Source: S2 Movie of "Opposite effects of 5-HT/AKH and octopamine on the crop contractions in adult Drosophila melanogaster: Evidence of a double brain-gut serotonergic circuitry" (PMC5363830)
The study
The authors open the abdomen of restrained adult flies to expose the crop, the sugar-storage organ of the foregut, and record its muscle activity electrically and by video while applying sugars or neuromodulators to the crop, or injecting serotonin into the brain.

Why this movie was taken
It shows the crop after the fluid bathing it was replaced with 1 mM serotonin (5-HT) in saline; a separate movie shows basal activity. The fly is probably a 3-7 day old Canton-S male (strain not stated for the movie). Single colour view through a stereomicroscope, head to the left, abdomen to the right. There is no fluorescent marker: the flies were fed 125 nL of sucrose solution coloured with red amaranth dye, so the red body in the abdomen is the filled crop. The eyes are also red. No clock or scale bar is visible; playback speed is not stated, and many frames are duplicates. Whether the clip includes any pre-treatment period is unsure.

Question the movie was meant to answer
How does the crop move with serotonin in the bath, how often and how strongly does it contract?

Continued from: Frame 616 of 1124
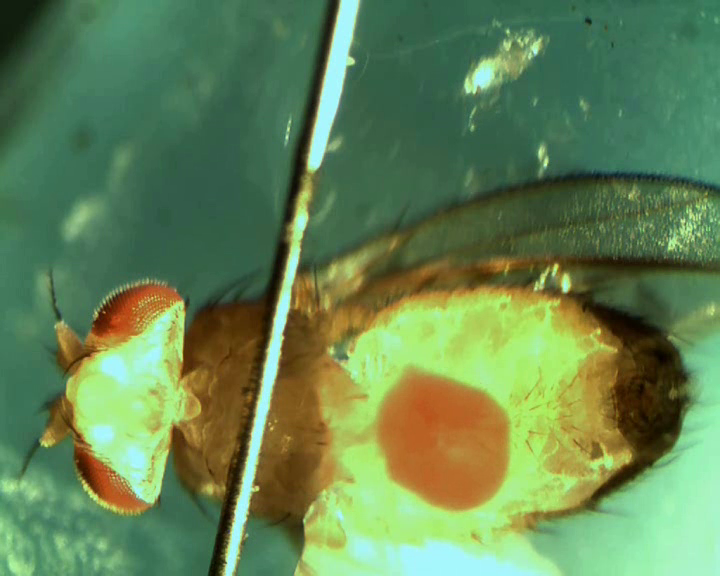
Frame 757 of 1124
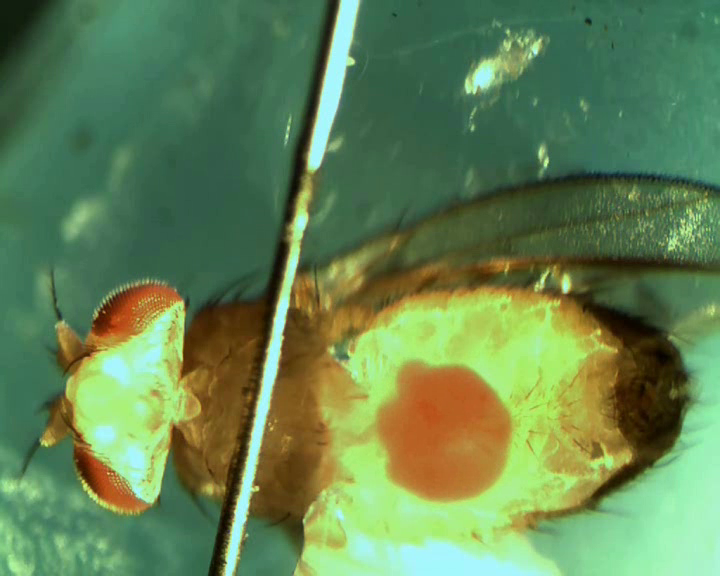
The crop muscle keeps kneading the meal, and contraction now returns rhythmically to the same region. The wing-side front wall is notched at least eight times, roughly every 15-20 frames; between notches it swells into a rounded lobe or draws back to an angular corner. Late in this stretch the notches pinch off a small knob, and a second, shallower dent forms on the opposite front flank, so separate patches of the muscle net are probably shortening together. The rear wall stays mostly smooth.

Recurrence at one place suggests a repeating local contraction there, perhaps because fibres are denser or more excitable near the duct. Length varies by only about 8% and width by about 12%, outlined area changes little, and no dye appears ahead of the crop, so this still looks like mixing rather than emptying. Activity sustained this long after the exchange further favours serotonin over mechanical disturbance. Frames can be converted to a true rate only if the playback speed is known.

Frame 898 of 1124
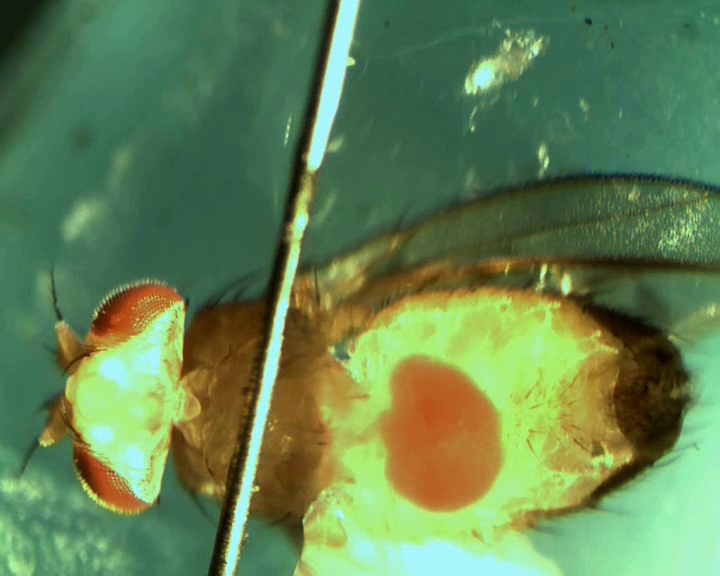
The crop muscle keeps kneading the meal, now by rhythmically shortening the sac along the body and letting it lengthen again. The rear wall draws forward four times, about every 40 frames, and the sac widens each time, least in the first. Peak widths are about 10% above the starting width. At the end it is about 10% shorter and 10% wider than at the start, an oval lying across the abdomen. Outlined area is nearly unchanged and no dye appears ahead, so mixing still fits better than emptying.

The wing-side front is notched about twice in each cycle, forming a knob or lobe that then merges back, so local contraction there continues at its earlier pace while the whole sac pulses more slowly. The middle of the front wall keeps its place while the wall beside it draws back, often leaving a small nub. It may be tethered by the crop duct, although the junction itself is not resolved.

Thorax and wing remain still. The activity shows no sign of fading, as expected if serotonin stays in the bath.

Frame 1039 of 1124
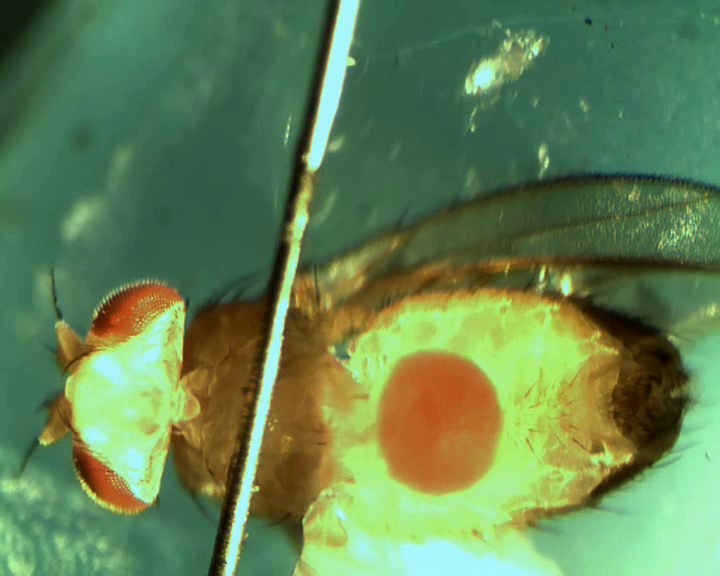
The crop muscle is contracting as a wave that travels around the sac. In the clearest cycles the flank away from the wing draws in first, the rear wall then pulls forward so that the sac shortens by about 7%, a dent next appears on the wing-side rear flank, and the contraction ends at the wing-side front as a deep notch that pinches off a knob while the opposite flank bulges. The dent takes about 20 frames to pass from one flank to the other, and the next wave follows after about 30. This ordered movement pushes sucrose around a closed sac, and shows that the dents at different places belong at least partly to one contraction rather than to unrelated patches.

The wing-side front is notched five times in this stretch, more slowly but at least as deeply as before. The middle of the front wall stays fixed, strengthening the idea of tethering by the duct. Outlined area is nearly unchanged, so mixing still fits better than emptying.

The final round shape comes as the opposite flank is drawn inward and the wing side is filled. It is probably the start of another wave rather than full relaxation or a fading serotonin response.

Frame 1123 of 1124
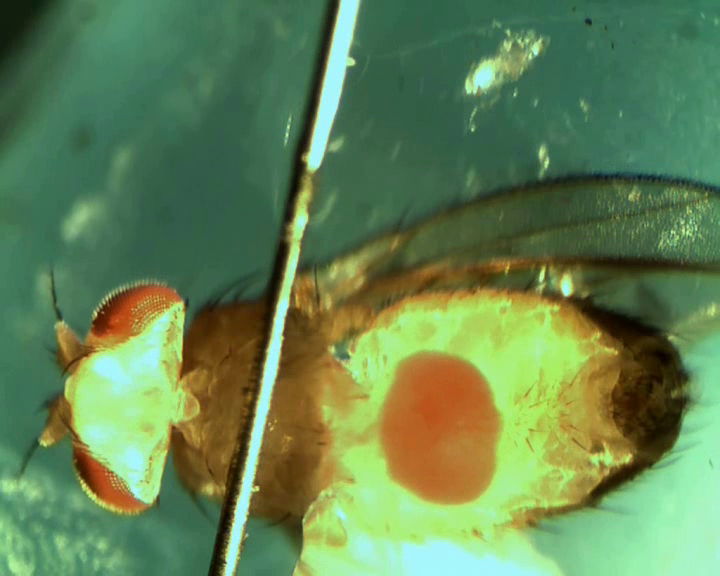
The crop muscle contracts again straight after the round shape, as expected if that shape was the start of another wave rather than a fading response. The wing-side rear flank dents, and the wing-side front then draws in to a deep notch that pinches off a knob while the opposite flank bulges. The front is notched twice more, less deeply, and between notches the sac rounds up. The second notch comes with a dent on the opposite front flank, so more than one patch of muscle can shorten together, and the travelling order is less clear in these last cycles. The crop ends about 7% wider across the abdomen and slightly shorter along it, with shallow dents in its wall.

The nub beside the notch returns in the same place, as expected if the duct tethers the front wall. Outlined area changes little and no dye appears ahead, so the sac is still mainly mixing its meal.

Overall, the crop shifts from weak, slow basal squeezing to sustained, stronger local contractions after the exchange, some of them travelling around the sac, consistent with serotonin exciting its muscle directly or through local nerve endings. The short basal stretch, unknown playback speed and lack of a saline-exchange control leave rate and cause unproven.

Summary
The crop stores sugar in a blind sac wrapped in a net of visceral muscle. Shortening in one part of the net displaces fluid into parts that yield, while valves along the duct control release. The clip has no clock, so times are frame numbers. In the basal stretch (1-235), the sac stayed smooth and rounded, with one slow narrowing of about 5%. A tool, probably a wick or pipette, then hid much of the abdomen (about 229-328). The fluid was clearly disturbed by 328, probably as serotonin was added. The crop was full and still at 331-334. It responded in two steps. From about 337 to 375 it narrowed by about 15%, then stayed long and narrow with shallow ripples until about 520. From 520 to 575 it shortened and widened, and deep notches began to recur at its wing-side front, continuing to the end. From about 960 to 1060 contraction travelled around the sac. Outlined area changed by only a few per cent after 375 and no dye appeared ahead of it, so the muscle mainly mixed the meal. The crop's forward shift between frames 235 and 331 came with the abdomen around it, so it is not a contraction.

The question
The movie answers largely, except for true rate. With serotonin probably in the bath, the crop contracts repeatedly and locally, without a deep ring and without fading through 1123. Its length ranges from about 146 to 116 pixels and its width from about 118 to 160, roughly a fifth and a third, against about 5% before exchange. The wing-side front is notched about 26 times between 555 and 1107: roughly every 15-20 frames at first, every 25-30 late on. In the study's separate basal movie, which appears to show the same fly, contractions come about every 40 frames in bouts broken by pauses of over 100 frames, and length and width vary by only 6-7%. So serotonin probably makes activity stronger, more frequent and continuous. Unknown playback speeds prevent a rate per second, and shape change is not force. There is no saline-exchange control, but in the ketanserin movie a similar exchange is followed by near stillness, so handling alone is a poor explanation; that bath contained a drug, so serotonin remains the likely rather than proven cause.

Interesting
1. Notches and knobs recur at the wing-side front wall, near a fixed nub that may mark the duct. This region could be more excitable, more densely muscled or more innervated. I am confident of the recurrence but not of its cause. Calcium imaging of crop muscle, with muscle and nerve staining, would test it, as would repeating serotonin with nerve activity blocked.

2. The sac is kneaded strongly yet keeps its area, so serotonin may excite its wall without opening the outlet. In blowflies, serotonin on the crop is reported to raise both contractions and emptying (PMC3969292), and to affect the lobes differently from a pump nearer the outlet (PMC3841069). I am moderately sure there was little net emptying, but a flat outline can miss volume change and slow outflow. Measuring dye in crop and midgut over time, while filming the valves, would test this.

3. In at least three successive cycles (about 960-1060) contraction passes from the flank away from the wing, around the rear, to the wing-side front in about 20 frames. In the basal movie, dents on that same flank run the other way, from rear to front. Serotonin may couple muscle patches into one circulating wave, or shift the site that starts it. I am confident of the order in these cycles, less so of the change of direction. High-speed wall tracking in more flies, with gap junctions in muscle disrupted, would test this.

